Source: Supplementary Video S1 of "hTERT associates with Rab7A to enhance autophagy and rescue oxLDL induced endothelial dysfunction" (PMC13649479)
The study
The authors raise, lower or chemically inhibit hTERT in cultured human umbilical vein endothelial cells (HUVEC), with or without oxidized LDL, and examine endothelial function, autophagy and lysosomes.

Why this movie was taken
It is one of two live recordings of lysosomes, one of untreated cells and one of cells given 5 µM MST312, a blocker of hTERT activity. The file has no caption or treatment label; from the file order it is probably the untreated one, but this is unsure. Cells were incubated with LysoTracker Red for 30 min and washed, then filmed on a Nanolive 3D Cell Explorer-fluo. Red is LysoTracker (lysosomes); grey is the microscope's label-free image of the cells. Single panel, one frame every 5 min for 18 h; the printed clock runs from 0 to 1080 min. Scale bar 10 µm.

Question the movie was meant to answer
Does the amount or distribution of the lysosome signal in these cells change over 18 h, and if so when and how?

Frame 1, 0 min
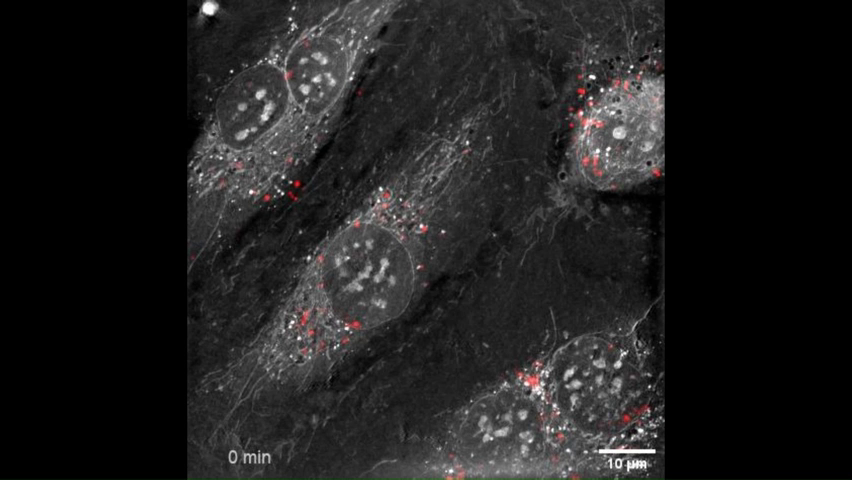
These are spread human endothelial cells, each with organelles packed around the nucleus and a thin, nearly empty periphery. Lysosomes are their digestive compartments: a V-ATPase pumps protons in, hydrolases work in the acid, and fusion with autophagosomes delivers worn organelles and proteins for recycling. LysoTracker is a weak base that becomes protonated and trapped there, so its signal reports acidic volume and retained dye, not lysosome number alone or digestive flux. Because the dye was loaded once and washed out, later fading could mean lost acidity, dye leakage or bleaching. The movie asks whether this pool grows, shrinks or moves over 18 h, probably without hTERT inhibition, though the treatment is uncertain.

At the start the cells hold acidic lysosomes as discrete puncta, mostly perinuclear. The central cell keeps them in two groups at opposite ends of its nucleus, among long thread-like structures that are probably mitochondria. Lysosomes cluster tightly between the two neighbouring nuclei at lower right, while the thicker, more compact cell at upper right carries many around its nucleus. Many refractile granules lack LysoTracker and are probably lipid droplets or other dense vesicles. Smooth nuclear envelopes and distinct nucleoli indicate interphase cells, with no obvious sign of death in the spread ones.

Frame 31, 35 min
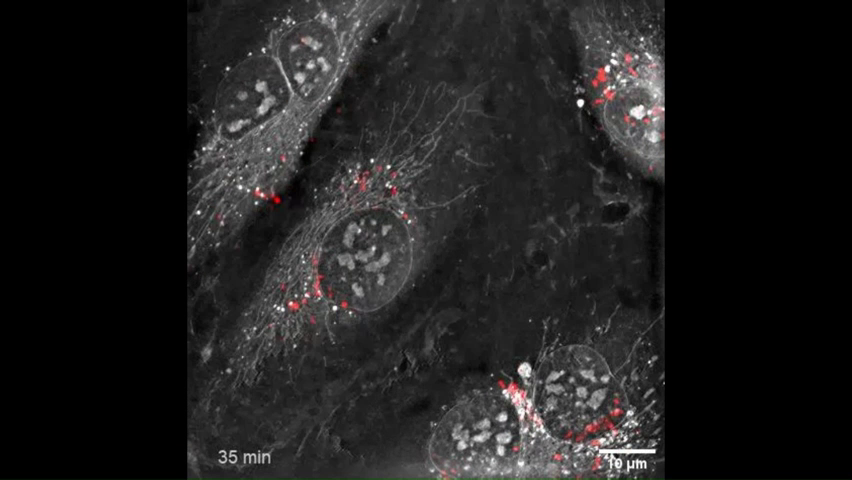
The cells redistribute their acidic lysosomes without clearly gaining or losing them, so the compartments still hold acid and dye 35 min in. In the central cell, the two groups stay at opposite ends of the nucleus, but the lower one draws closer to the envelope. Between the neighbouring nuclei at lower right, lysosomes line up in a narrow band, with another row beneath the right nucleus. The row stands out more from about 15 min, when the cell interiors also sharpen, so a focus change may explain some of its apparent gain. Inward gathering would fit dynein-driven transport along microtubules, though neither is labelled here.

The compact cell at upper right shifts its body and nucleus away from the central cell, and its lysosomes collect on the nucleus's upper-left side, suggesting migration or reshaping rather than lysosomal loss. The central cell's probable mitochondria now reach outward as long, thin threads, a form more typical of healthy, connected networks than of fragmentation.

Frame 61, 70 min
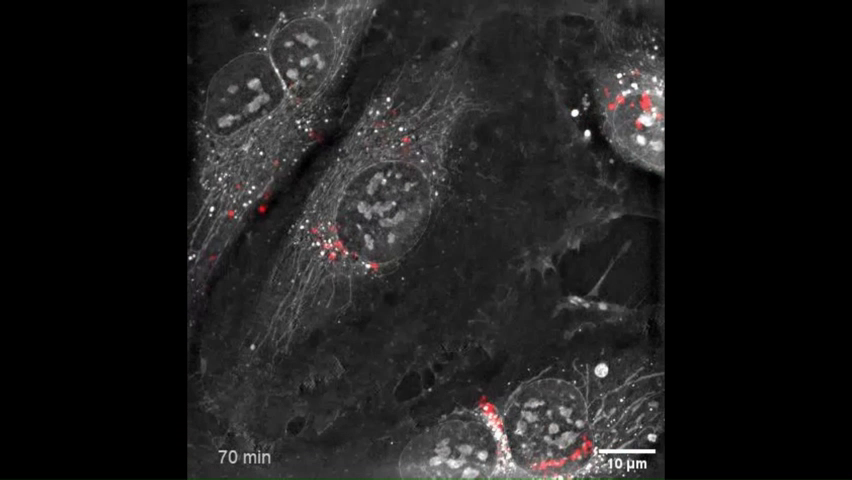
The central cell is moving and carries its acidic lysosomes with it, while its visible pool becomes more polarised and shrinks. Its nucleus travels about 9 µm, mostly toward its upper end, while the lower-right pair shifts down and left; these opposing paths mean cell movement, not stage drift. The lysosomes below the nucleus gather at the envelope, while the upper group thins to a few dim puncta, and the cell's LysoTracker area falls by about half, from roughly 17 to 9 µm², mainly after 45 min. Retrograde transport could explain the clustering. Dye loss, weaker acidity, or lysosomes packing together or leaving the focal plane as the cell thickens could each explain the drop, so it is not yet evidence of failing acidification.

In the lower pair, the band between the nuclei persists, and the row of separate lysosomes beneath the right nucleus closes into an almost continuous arc that follows the nucleus as it moves, suggesting a stable perinuclear position. The compact cell's lysosomes move from beside its nucleus to overlap it, probably lying above or below. Its LysoTracker signal remains strong, so the dye has not faded everywhere by 70 min.

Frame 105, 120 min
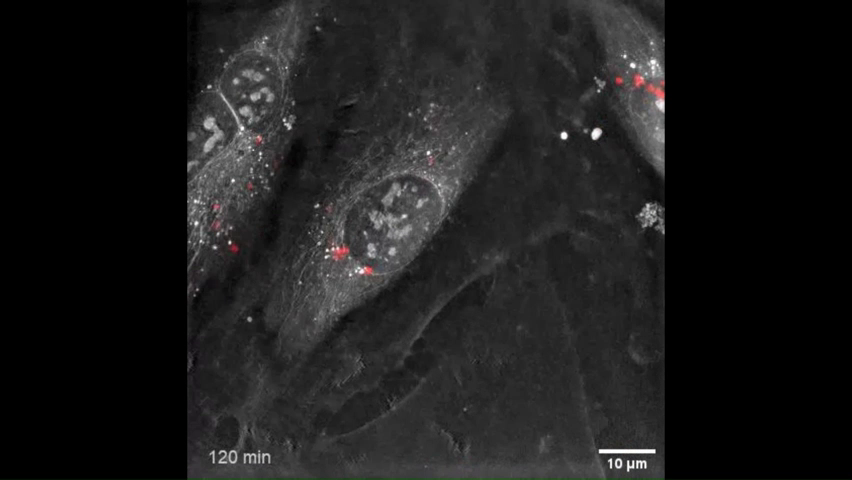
The cells continue to rearrange, and the central one narrows as its lysosomes gather at one side of a nucleus that has nearly stopped travelling. Its thin margins draw in and its cytoplasm looks denser, which suggests partial retraction and thickening. The lower lysosomes remain many separate puncta until about 110 min, then appear as two compact patches against the envelope at 120 min; above the nucleus only a dim trace remains. Tight clustering or fusion, dye loss, or a thicker cell placing lysosomes out of focus could explain this. Its probable mitochondria look shorter and less distinct, which thickening could also cause.

The lower-right pair migrates out of view by 110 min, taking a large lysosome pool with it, so the drop in total signal is not evidence of lost acidity. Behind it, a rounded gap between thin cell margins shrinks, probably as lamellae spread. The compact cell elongates, and its still-bright lysosomes form a row along its nucleus.

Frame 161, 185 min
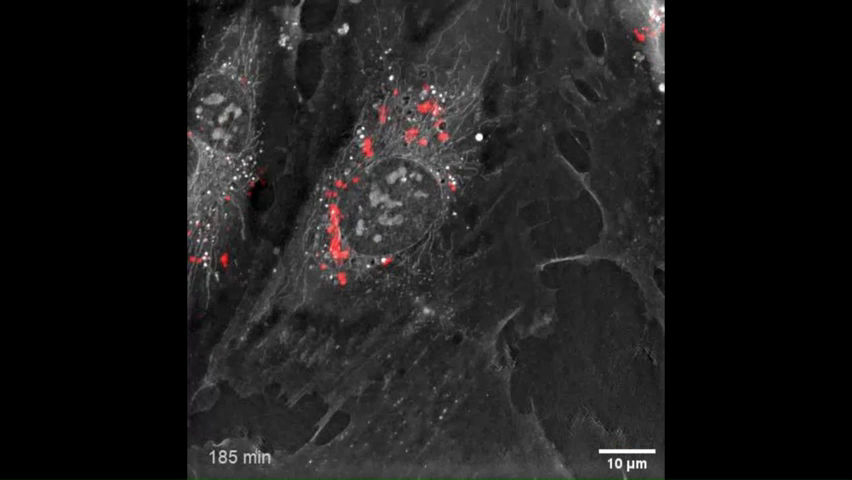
The central cell's visible acidic pool expands and spreads back around the nucleus, reversing the earlier gathering at one side. Between 120 and 150 min, the two patches extend into an arc along the nuclear edge facing the left neighbours. From 160 min, LysoTracker-positive bodies multiply above the nucleus, and by 185 min the arc's upper part has broken into separate clusters. The cell also flattens, and its probable mitochondria again appear as long threads. Flattening could bring hidden lysosomes into focus, although the arc grows through both blurred and sharp frames. With dye washed out, renewed acidification trapping residual dye, or lysosome swelling, is possible but unproven. The upper group's earlier thinning therefore was probably not lasting dye loss.

Small, dark, watery vacuoles now lie among the upper lysosomes, perhaps macropinosomes or swollen endolysosomes. The left neighbours keep scattered puncta with no comparable gain, so the increase is not shared by all cells. The compact cell is moving out of view.

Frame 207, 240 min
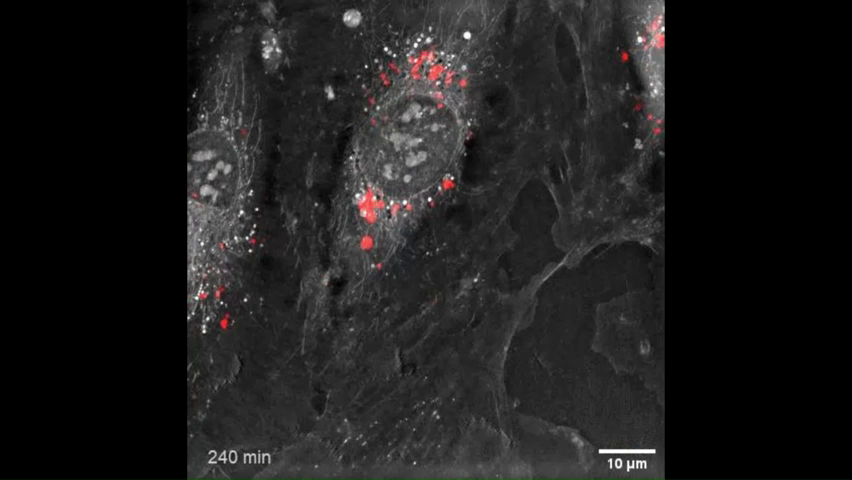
The central cell is migrating again, and its acidic lysosomes sort to the two ends of the nucleus along its path. The nucleus advances about 11 µm, roughly away from a long tail that thins by 215 min and can no longer be followed to its far end by 230 min. Such tail release is usually driven by actomyosin contraction, though neither protein is labelled.

The lysosomal arc beside the nucleus is brief: by 195 min most of it has collapsed into a cluster at the rear, while smaller bodies ahead form a crescent near the leading side. Because front and rear signals both stay strong, redistribution explains this better than dye loss. Clustered or fused lysosomes would look alike here.

The left neighbour slides the opposite way with its sparse puncta, ruling out stage drift. The compact cell did not leave; more of its lysosome-rich body is in view again. The central cell's visible pool stops growing: it peaks near 60-70 µm² at 190-225 min and slips to 50-55 µm² at 240 min, still more than three times its area at the start.

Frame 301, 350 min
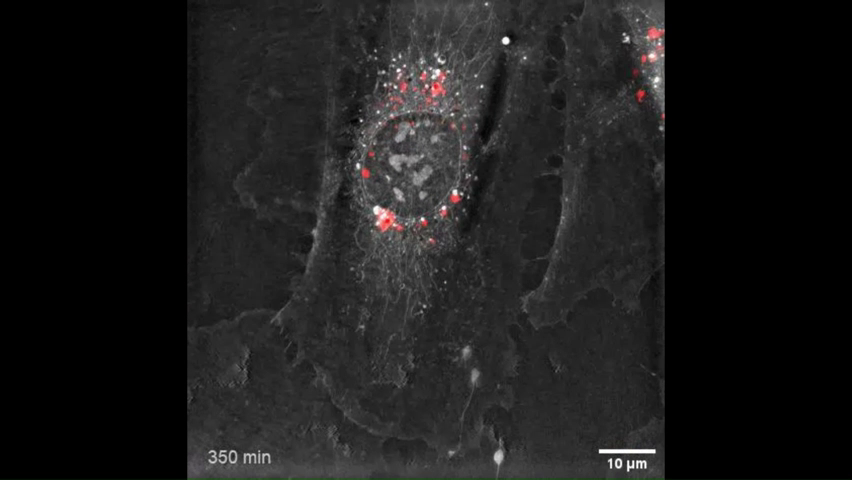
The central cell stops advancing and spreads, keeping acidic lysosomes at both ends of its nucleus. By 255 min a large body trailing the rear cluster is no longer separate, probably because it was pulled in, while a row persists along the rear envelope. The nucleus stays nearly still until 330 min, then shifts about 4 µm rearward and looks rounder by 350 min. Behind it, probable mitochondria change from a narrow bundle to a fan of threads, consistent with flattening.

This cell's visible LysoTracker pool falls slowly, from about 52 to 37 µm²: the rear cluster shrinks and the front crescent becomes small, separate puncta. The threads and envelope look as sharp as before and the compact cell keeps a strong signal, so general defocus or whole-field bleaching fits poorly. Dispersal into faint bodies, slow dye leakage, or reduced acidic volume in this cell remain possible.

The left neighbour migrates away, taking its puncta almost entirely out of view by 330 min. Around the central cell, thin margins open and close gaps. A stretched tether below it thickens around 310 min and is gone by 330 min, leaving beaded strands nearby that are probably retraction remnants.

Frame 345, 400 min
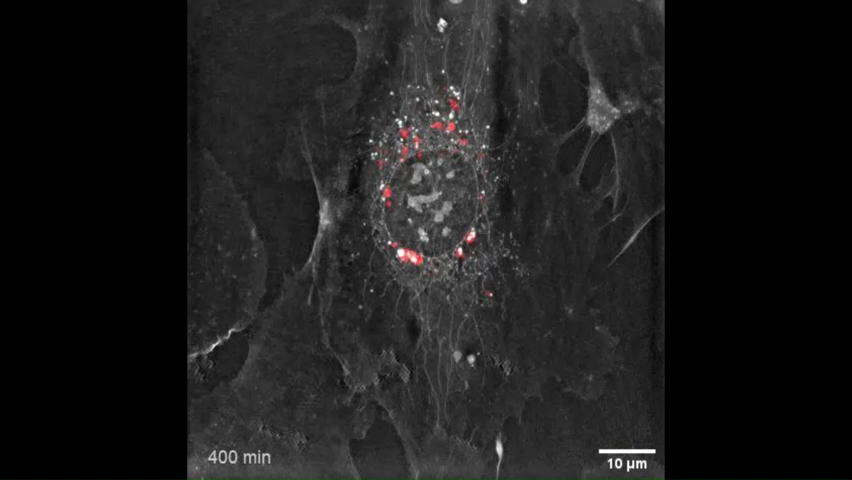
The central cell reverses direction, and its two lysosome groups keep their places at the nuclear poles. Its nucleus travels about 8 µm back toward the former rear, mostly between 355 and 375 min, so the old rear cluster now leads. Position therefore appears tied to the nucleus and long axis rather than to a fixed front or rear. That cluster flattens into a short bar against the envelope, where refractile granules overlap LysoTracker: dense lysosomal contents or lipid droplets pressed alongside would look alike. Probable mitochondria straighten into long, nearly parallel threads at both ends, as expected if the cell is elongating along its microtubules.

The visible acidic pool keeps shrinking, from about 37 to 30 µm², with the bar losing area first and the opposite group still strong at 390 min but sparser at 400 min. The decline is therefore sustained since about 225 min, although the cell still holds more LysoTracker-positive area than at the start. The compact cell leaves view by 400 min, lowering total signal without showing lost acidity.

Neighbouring margins on both sides contract into dense knots with tapering strands, probably retracting protrusions still held by adhesions.

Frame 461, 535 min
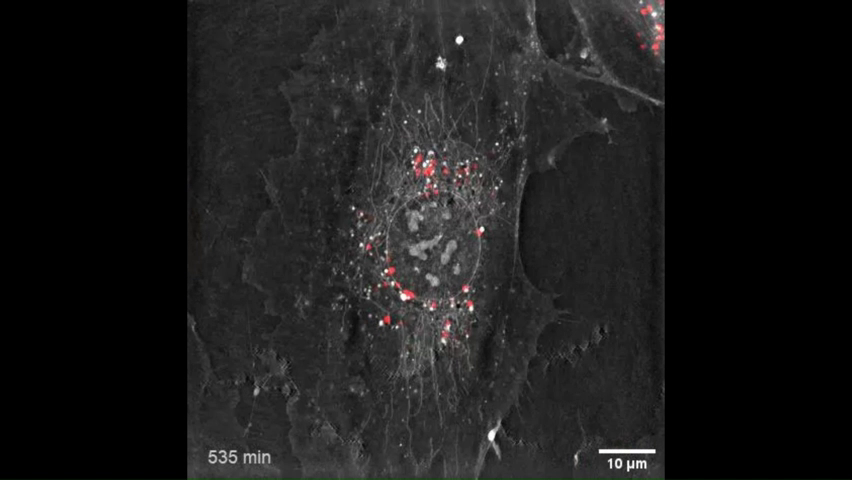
The central cell holds its acidic lysosome pool at the lower level reached by 400 min and breaks up its tight clusters: visible LysoTracker area fluctuates between about 22 and 32 µm², roughly half the 4-h level, with no recovery and no further fall. At the leading pole, the bar against the envelope separates into individual bodies by 465 min. By 490-510 min many small puncta lie beyond it, and by 535 min they are scattered among the probable mitochondria. Separation this easy suggests that much of the bar was tethered lysosomes rather than one fused compartment. The opposite group regains many puncta, probably through regrouping. One cluster slides up the nuclear flank between about 445 and 475 min; the nucleoli keep their orientation, so nuclear rotation did not carry it.

LysoTracker bodies often keep a refractile granule beside or within them, suggesting physical association, either dense contents or lipid-droplet contact.

The nucleus advances about 8 µm further the same way, mainly at 445-465 and after 510 min, with a slight return between. Lysosome-rich neighbours pass through at left and enter at upper right, changing total signal without showing altered acidity.

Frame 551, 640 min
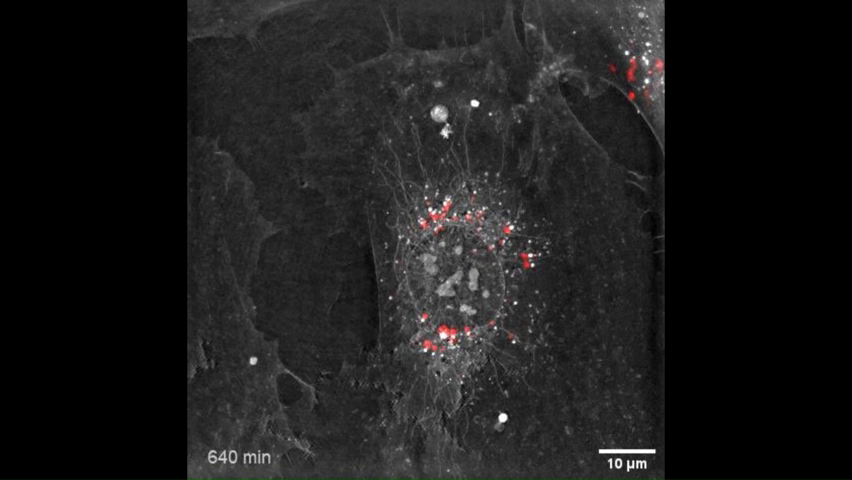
The central cell turns sideways: it pulls in one flank and spreads the other, and its acidic lysosomes follow the new shape without further loss, their visible area staying near 25-29 µm². The nucleus barely moves until about 570 min, then travels roughly 9-10 µm downward and right. Its nucleoli tilt together by about 20° over the interval, so the whole nucleus turns slightly with the cell. The left margin opens into a gap by 585 min and draws close beside the nucleus by 605 min, while thin lamella fills the former gap on the right. Rac-driven protrusion with rear contraction would fit, though neither is labelled. Refractile bodies above the nucleus move toward it, probably carried by the retracting cell end.

Scattered lysosomes below the nucleus regather into a tight group by 570 min and a flat bar at 605-625 min, so clustering is reversible. Left-flank puncta dwindle while bodies on the right move away from the envelope, and the upper group draws inward to form a crescent by 640 min. Cytoskeletal transport or cytoplasmic flow could both do this.

The upper-right neighbour brings more bright lysosomes into view, adding signal without new acidification.

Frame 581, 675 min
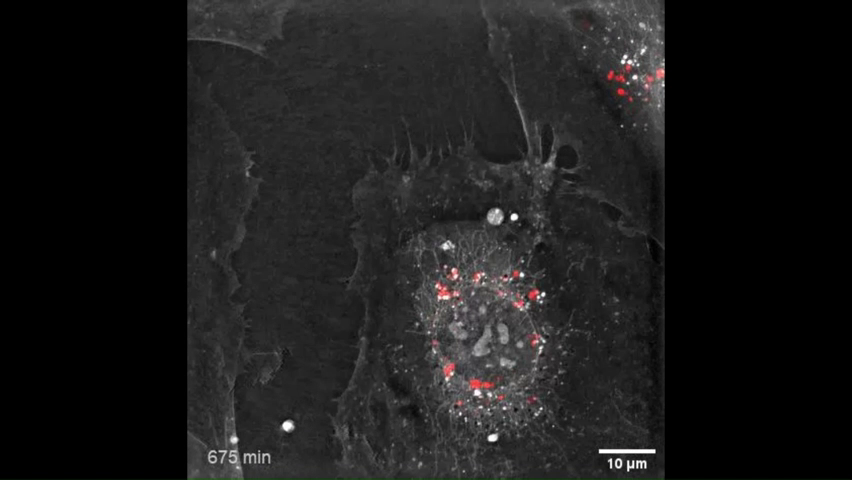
The central cell pulls in its upper end and moves its nucleus about 11 µm downward and right, mostly after 650 min, with its acidic lysosomes still at both nuclear poles. The upper margin recedes roughly 20 µm, leaving fine retraction fibres still anchored to the newly exposed substrate, and thin links to the left neighbour give way by 675 min. Actomyosin contraction probably drives this. The refractile bodies close in on the nucleus, supporting the earlier idea that the retracting end carries them.

Between nucleus and rear, long straight probable mitochondria become short and looped from about 655 min, more likely compaction or buckling than proven fragmentation.

The upper lysosomes spread across the nuclear cap by 655 min, then form several groups hugging the envelope; bodies once set apart on the right draw inward. The lower group keeps a bar at the leading pole plus a flank cluster, and small watery vacuoles lie among the granules beyond that pole. LysoTracker area stays near 26-34 µm², on the plateau held since about 400 min and still about half the 4-h level, so this reshaping mainly repositions the pool.

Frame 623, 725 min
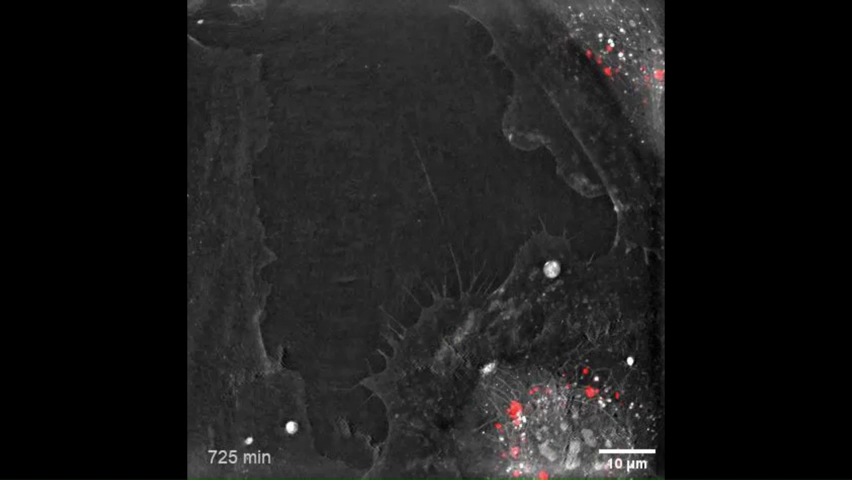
The central cell makes its longest continuous run so far, its nucleus travelling about 25 µm toward lower right at a nearly steady 0.5 µm/min, and its acidic lysosomes go with it. The rear margin follows by a similar distance, leaving retraction fibres that suggest adhesions releasing behind contracting cytoplasm. The path turns more rightward after 705 min. The probable mitochondria, looped at 675 min, lengthen again into trailing threads, supporting buckling over fragmentation.

Upper-left lysosomes draw out into a column along the nuclear flank by 705-715 min and partly regather into a large cluster at 725 min; those at the upper right loosen into separate bodies. The lower group passes out of view from 715 min, so less signal does not mean lost acidity. Small watery vacuoles surround the nucleus at 685-705 min while the visible lysosome area stays unchanged, so vacuoles can appear without a larger acidic pool.

The largest refractile body lags the nucleus while a smaller one keeps pace, so rear retraction does not carry them as one unit. A tether to the upper neighbour persists to 705 min; by 725 min that neighbour spreads ruffled lobes into the vacated space.

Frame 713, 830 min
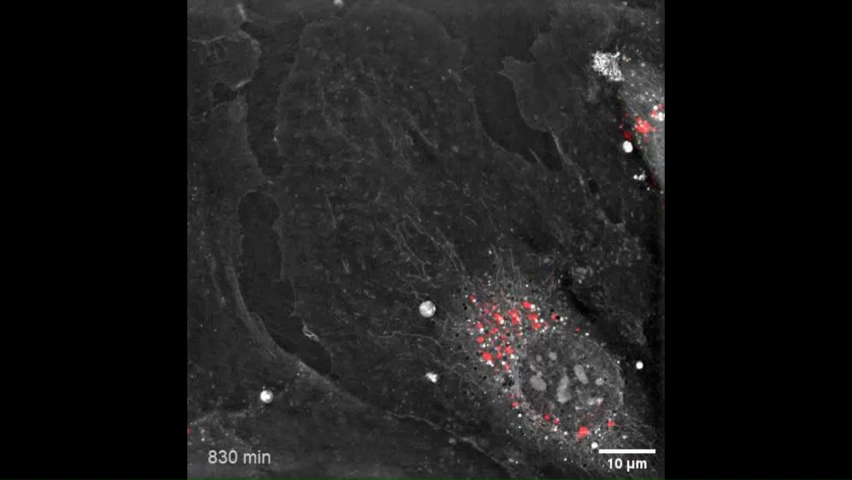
The central cell repolarises, turning its former rear into a broad new front, and its acidic lysosomes gather between the nucleus and that front. After drifting right until about 760 min, the nucleus reverses and travels roughly 13 µm back toward the upper left. Meanwhile a lamella, first edged along an old retraction fibre, advances about 45 µm between 745 and 830 min, roughly 0.5 µm/min, and nearly fills the gap. Rac-driven actin assembly probably powers this, while the old fibre may offer a ready adhesive track.

Lysosomes capping the nucleus form an arc by 795 min, crowd its front-facing side at 810 min, and loosen into a cloud of many puncta by 830 min. Those at the opposite pole come back into view still LysoTracker-positive, so they had not lost acidity. The front-side LysoTracker area is little changed, about 25 µm² at 750-810 and 29 µm² at 825 min, so most of the apparent gain by 830 min is lysosomes re-entering view. Small watery vacuoles lie among the cloud, but they were already present during the preceding run and before the ruffling at 775 min, so they do not show macropinosomes newly feeding lysosomes.

The upper-right neighbour contracts around 775 min, then respreads with lysosomes still bright.

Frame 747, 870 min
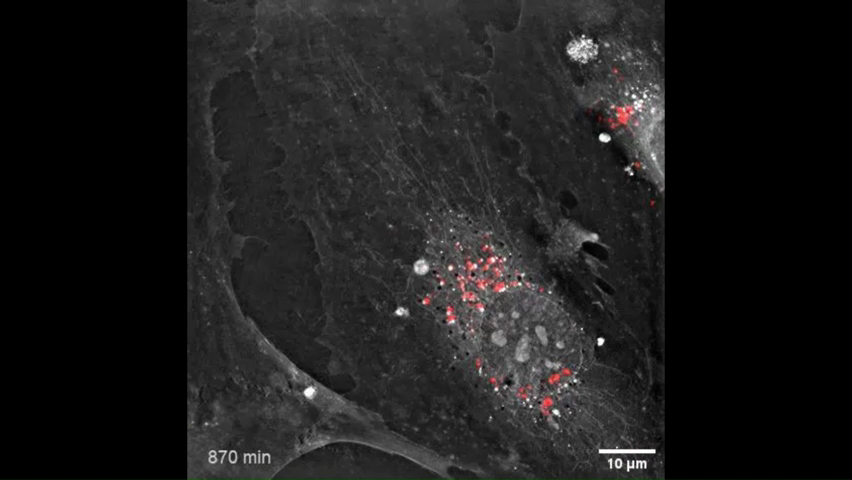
The central cell follows through on its turn: its nucleus moves about 10 µm into the lamella it built earlier, at a fairly steady 0.25 µm/min with one brief slowing near 855 min. This supports protrusion coming first and the cell body following, although traction and actomyosin are not labelled. Long probable mitochondria fan into the front, as expected if microtubules extend there.

The lysosomal cloud keeps pace ahead of the nucleus and stays spread as separate LysoTracker puncta. Its visible area grows slightly, bringing the cell to roughly 40-45 µm² against 25-30 on the long plateau, partly because the trailing pole is now back in view. At that pole, bodies gather into a few larger groups along the envelope. The nucleoli keep their orientation, so the nucleus is not carrying these groups around by rotating. Watery vacuoles persist among the front puncta without obvious enlargement, so they give no sign of progressive vacuolation.

The gap on the cell's left widens as its flank recedes and the left neighbours draw into thick, curved bands, while the gap at upper right largely closes. Beside the nucleus, a neighbouring protrusion shortens into a dense knot with trailing strands, probably retraction. The upper-right neighbour's lysosomes remain bright.

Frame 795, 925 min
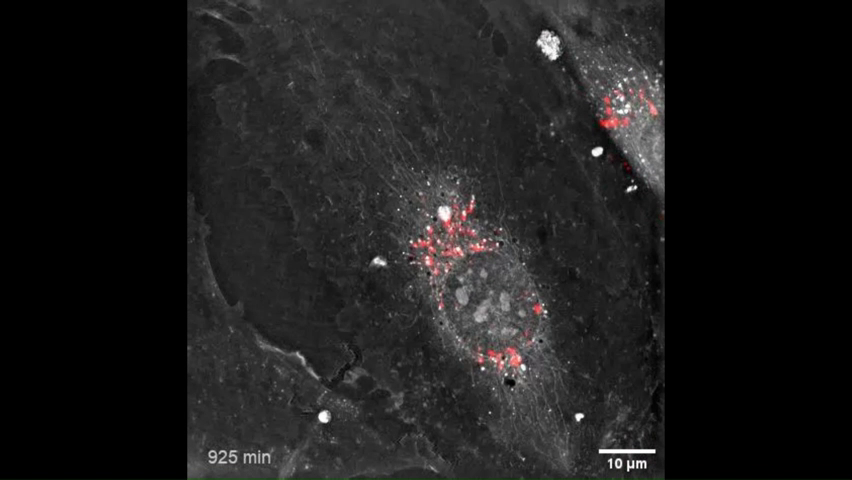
The central cell keeps following its new front, its nucleus advancing about 9-10 µm at a fairly steady pace, roughly a third of its earlier fastest run. Behind the nucleus, probable mitochondria straighten into long threads converging on a tapering rear, consistent with elongation under traction.

The acidic lysosomes still lead the nucleus, but their cloud tightens from about 905 min, and by 925 min separate round puncta look more like connected streaks. Close packing, tubule formation or movement during acquisition could each explain this. The visible LysoTracker pool grows again, from about 42 to 57 µm², mostly at the front. The nuclear edge and threads look equally sharp throughout, so refocusing is an unlikely cause; more acidic volume, faint bodies brightening or thicker cytoplasm could do it. At the trailing pole, scattered groups regather into one cluster that keeps up with the nucleus, while a watery vacuole once among them is left just behind. The front shows fewer small vacuoles, weighing against progressive vacuolation.

Neighbouring cells reseal much of the space: the strands and holes on the right close by 915 min, and the thick lower-left bands flatten into thin, ruffled lamella. The upper-right neighbour's lysosome clump opens into several perinuclear groups.

